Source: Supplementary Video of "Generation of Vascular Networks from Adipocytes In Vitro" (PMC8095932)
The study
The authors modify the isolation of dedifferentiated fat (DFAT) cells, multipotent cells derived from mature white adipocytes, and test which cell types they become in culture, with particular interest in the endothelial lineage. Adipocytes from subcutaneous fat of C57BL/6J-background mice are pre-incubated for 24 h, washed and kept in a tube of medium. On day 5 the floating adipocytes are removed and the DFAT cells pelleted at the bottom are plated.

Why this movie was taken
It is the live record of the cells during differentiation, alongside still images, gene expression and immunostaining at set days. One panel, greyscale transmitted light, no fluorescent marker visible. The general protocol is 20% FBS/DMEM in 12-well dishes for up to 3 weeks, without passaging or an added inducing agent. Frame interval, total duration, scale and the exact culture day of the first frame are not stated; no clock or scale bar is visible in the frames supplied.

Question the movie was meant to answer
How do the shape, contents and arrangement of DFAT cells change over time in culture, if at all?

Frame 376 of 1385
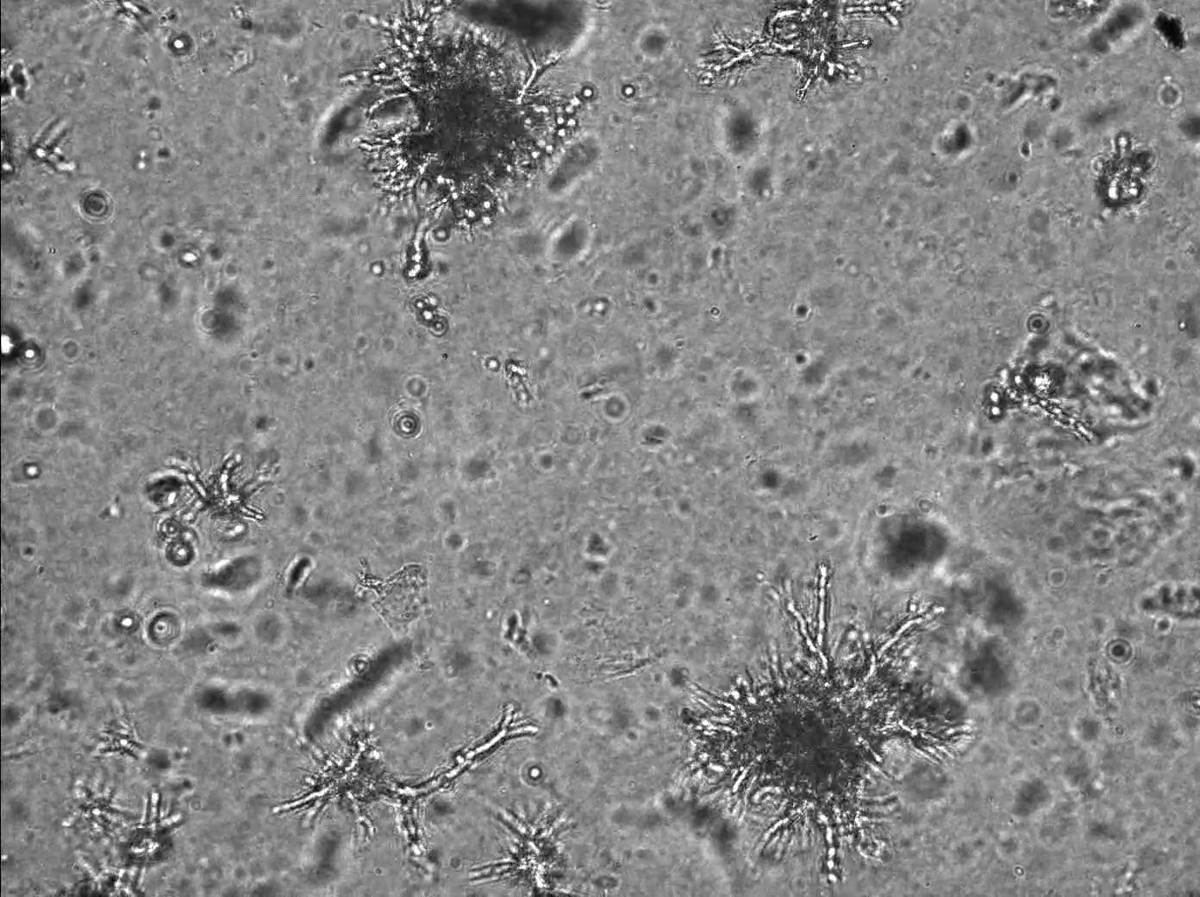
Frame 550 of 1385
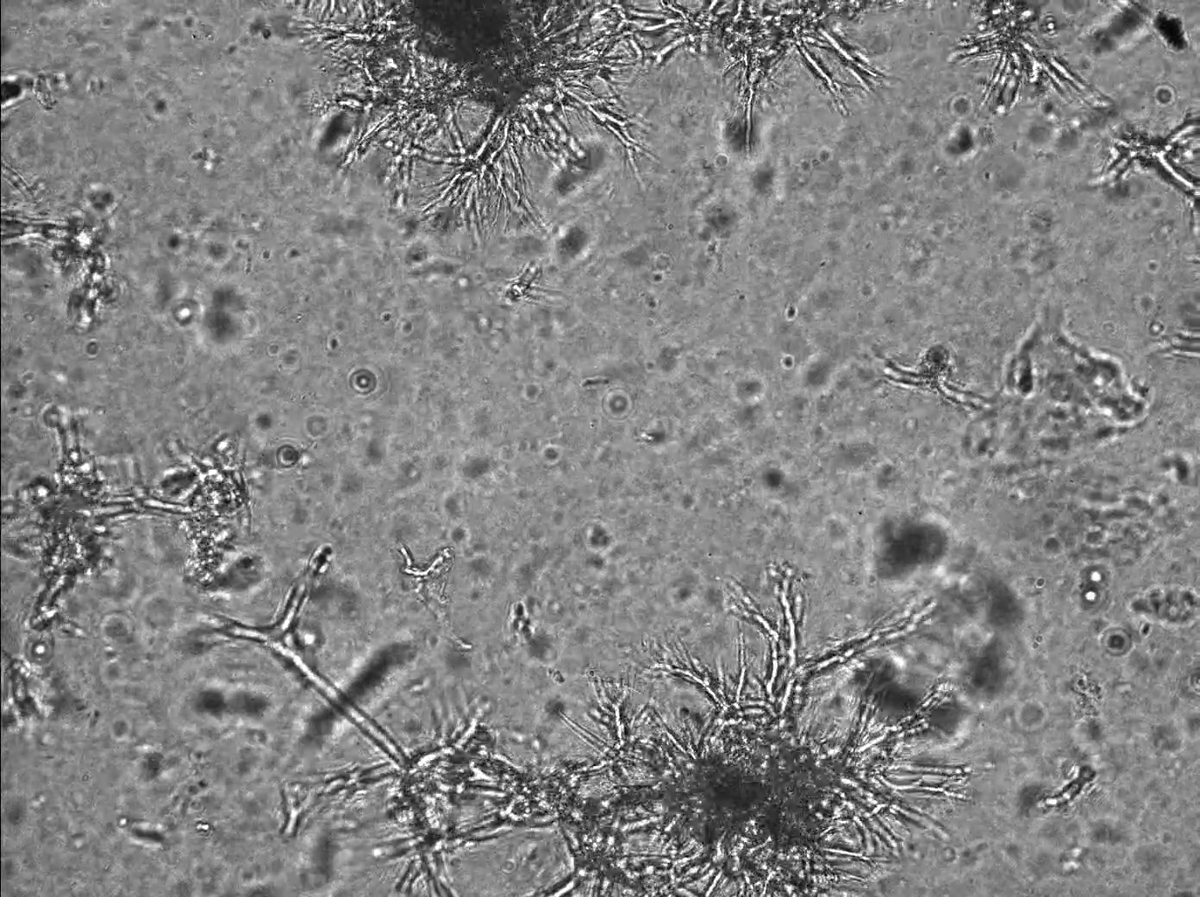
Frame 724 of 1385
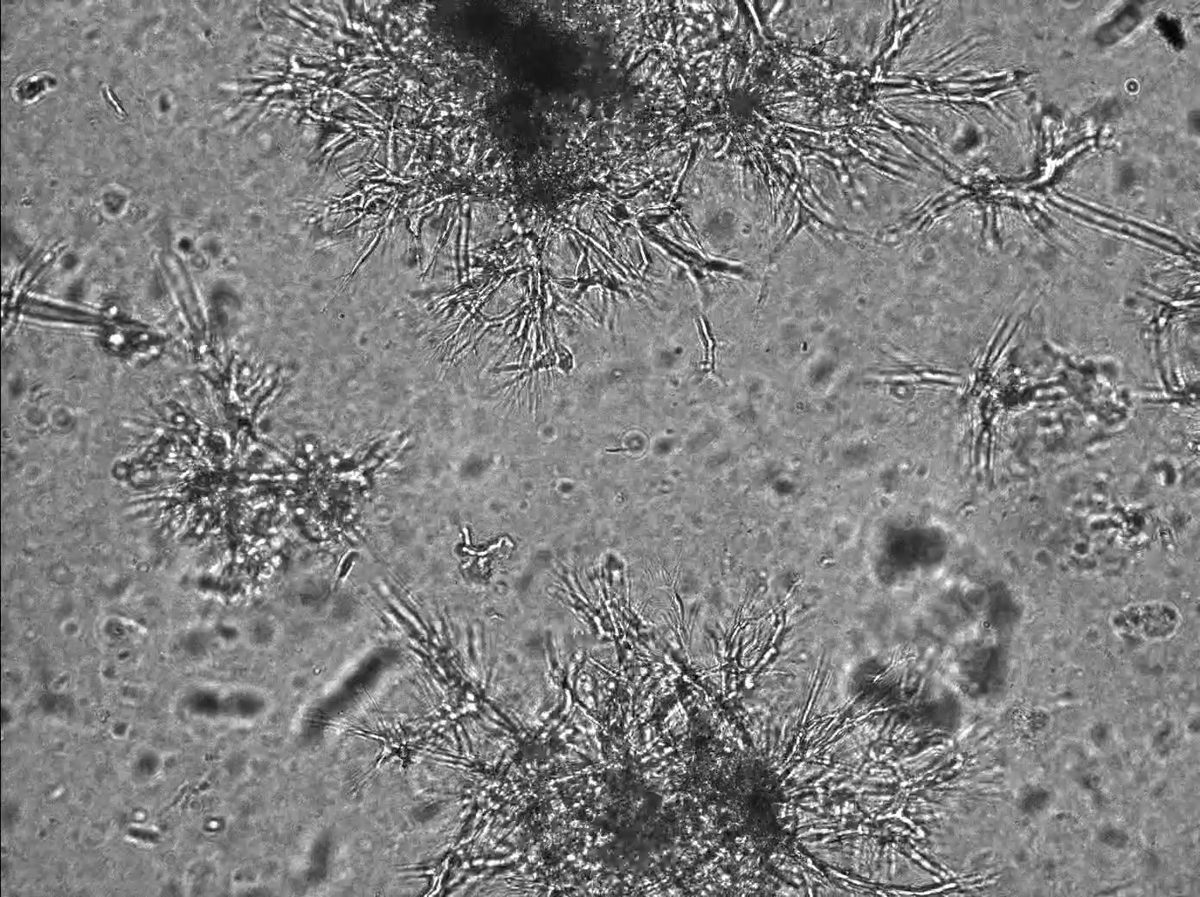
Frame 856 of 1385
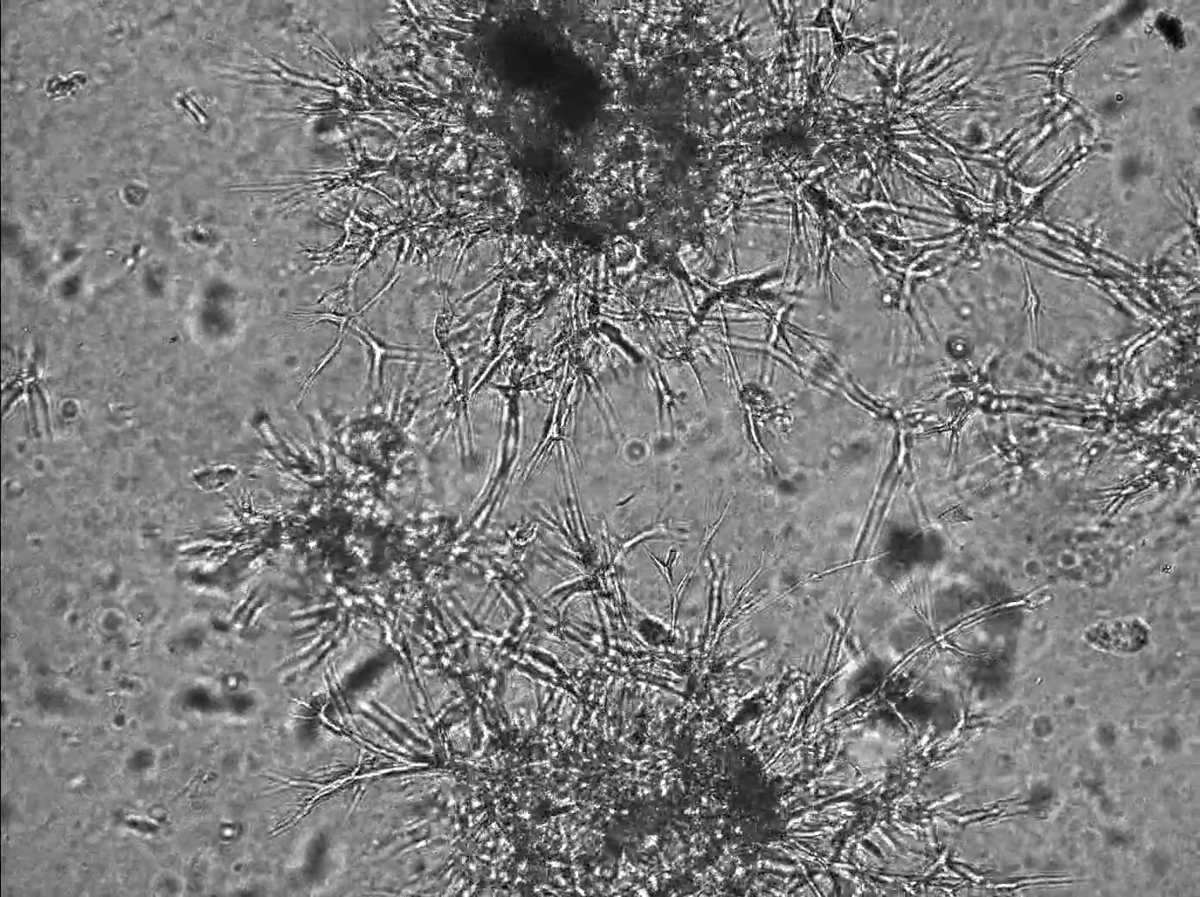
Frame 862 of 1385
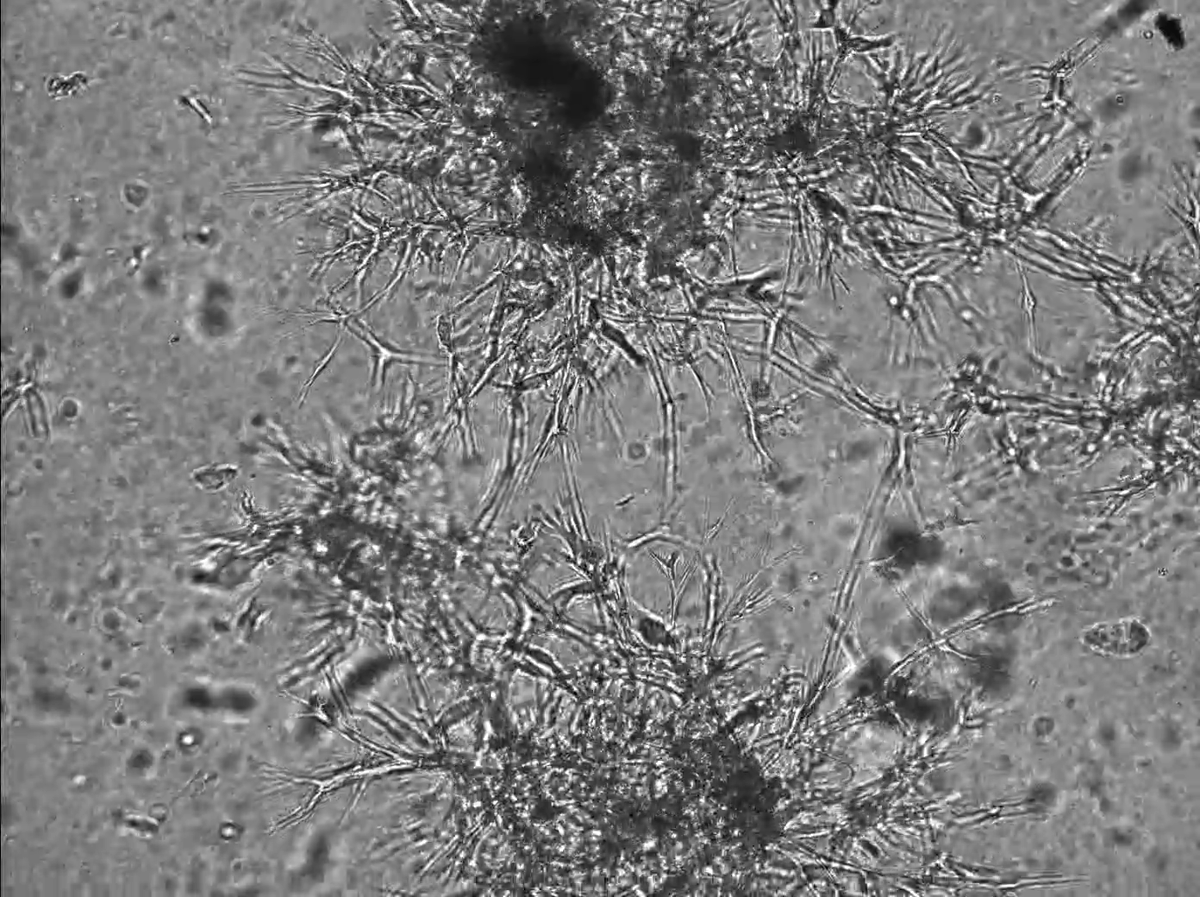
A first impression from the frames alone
The upper mass retreats, reverses and approaches the lower star before a direct bridge is visible. Seen: the upper mass shifts out past the upper field edge between about 396 and 514, then its core returns from about 550 and keeps moving toward the lower star. Visible cross-gap bridges appear only from about 830. The notes describe the later hauling and the core coming into view, but not the reversal or its start before contact. Inference: the early return cannot be explained by the bridges seen later. Loss of an off-field pull, matrix-borne tension, directed collective crawling, or pull through side clusters could explain it. This is an observation about the mass itself, separate from whether the substrate moves.

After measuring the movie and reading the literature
A cell clump turns back as neighbours link
In one movie, one clump of fat-derived cells drifts toward the edge of view and then turns back at about the time a cell strand is seen joining it to a neighbour at its side, long before anything is seen to span the gap to the clump below; whether the strand does the pulling was not tested.

What this movie cannot settle comes first: nobody cut a link or blocked contraction, and the mass leaves part of itself outside the field. The cause of its turn is therefore untested, and there is one turn to study.

The turn itself is real. The lower edge of the upper core climbs at about 1.1 px per frame and reverses at 464-467, not 550. A fixed dirt mark moves 0.7 px or less. Texture inside the mass reverses too, at 462 horizontally and 471 vertically, so it is not only new tissue coming into view. New tissue does enter, however: the darkest area more than quadruples, and the lower part of the mass moves down steadily only from about 560-590. The retreat is older than reported and has a small swing at 330-370.

The first reader was right that bridges across the gap come too late: they appear at about 808-829, through the left cluster. But a side link was missed. At 472 a strand to the upper-right cluster shows at the very top of the field. At about 462 the pair had gone from separating to closing, the mass turning right and the cluster left.

Does linking generally quicken approach here? In 2 of 3 side pairs the largest rise in closing speed falls near the first visible link: 463 against 472 for the upper mass, and 601 against 595 for the left cluster, whose link lies wholly inside the field. The right and far-right clusters fail the test; they separate in x by this measure while they link. The left pair also has an earlier rise, at 526, without a link. The upper mass turns 7-10 frames before its strand is seen, so its first contact, if that is the cause, lies above the field.

I hold a pull through the side link as the likeliest main cause of the turn, at about 50%. A change outside the field, either a lost pull or a merging aggregate pushing in, stands at about 33% and probably drives much of the later descent. Attraction between the two large masses is poorly supported, since the lower core moves away, although low match scores leave matrix strain open.

The paper's text and all four figures show no tracking. The nearest paper opened describes islet cells moving together along narrow connections. What is left as new is a large DFAT aggregate reversing near the time of a side link: a new case of a known kind, of modest interest.

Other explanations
1. Change outside the field (loss of an off-field pull, or an off-field aggregate merging and pushing or spreading in): about 33%. For: the mass turns before the strand is seen; dark area grows from 4,522 to 21,035 px; speed falls from top to sprouts (vy 1.74, 1.06, 0.30 at 588); an earlier swing had no visible link. Against: it does not predict the cluster's simultaneous leftward turn. It is the likeliest source of much of the later descent.
2. Mutual tension through the matrix across the gap before contact: about 7%. For: gap specks shift by several px, up in the retreat and back later, and two other approaches begin before a link is visible. Against: the lower core moves away. Speck match scores are only about 0.2-0.7 in the gap, so strain is not excluded.
3. Directed crawling on the mass's own sprouts toward the lower star: about 7%. For: sprouts at the lower front move toward the core at 492-560 while the top of the mass moves down. Against: the first strong motion is to the right.
4. A hidden cross-gap strand before the turn: under 2%; none in full-resolution crops, though a strand below optical resolution cannot be ruled out.
5. Drift, refocus or new tissue alone: under 2%.

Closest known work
Nearest, PMC5818004 (opened, passages): zebrafish islet cells put out fine protrusions, and cells and groups move together along narrow connections (7 of 11 tracked samples) which then broaden; its discussion cites filopodial contacts as a proposed pulling force. Same: link, approach, merging. Left as new: a large cultured DFAT aggregate reverses its direction at about the time a side link appears, and the neighbour turns too.
PMC10903482 (opened, passages): collective back-and-forth migration in mammary organoid branches, about 108 min between reversals; cells inside a branch, cause is jamming at the tip.
PMC6594931 (opened, passages): U-turns of single endothelial cells in aortic sprouts.
PMC12074657 (opened, passages): endothelial network models, including attraction by matrix strain; dispersed cells.
PMC3972096 (opened, passages): breast cells pull and realign collagen; no aggregates moving together in the passages read.
PMC11118126 (opened, passages): mechanical communication in smooth muscle branch assembly on hydrogel; no aggregate reversal in the passages read.
PMC4499882 (abstract opening only): collective migration in 3D matrix by dynamic pulling.

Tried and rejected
Came out against the reading: the far-right pair shows no speed-up at its link; the left pair has an earlier rise at 526 with no link; the far-right cluster moves left before a visible link; the mass turns 7-10 frames before its strand is seen; the 330-370 swing has no visible side link. The left pair's speed-up at 601 came out for it.
Mutual approach of the two large masses was tested and not seen. Matrix strain from gap specks is inconclusive because match scores are low.
Failed runs: a check empty, a check out of memory, a check empty; replaced by checks. Phase correlation on rod and bubble is unusable once tissue covers them. Automatic gap widths after about 772 are not trusted, so the first crossing was read by eye.
Searches on DFAT time-lapse, aggregate attraction, neuronal aggregates and matrix communication gave no direct match.

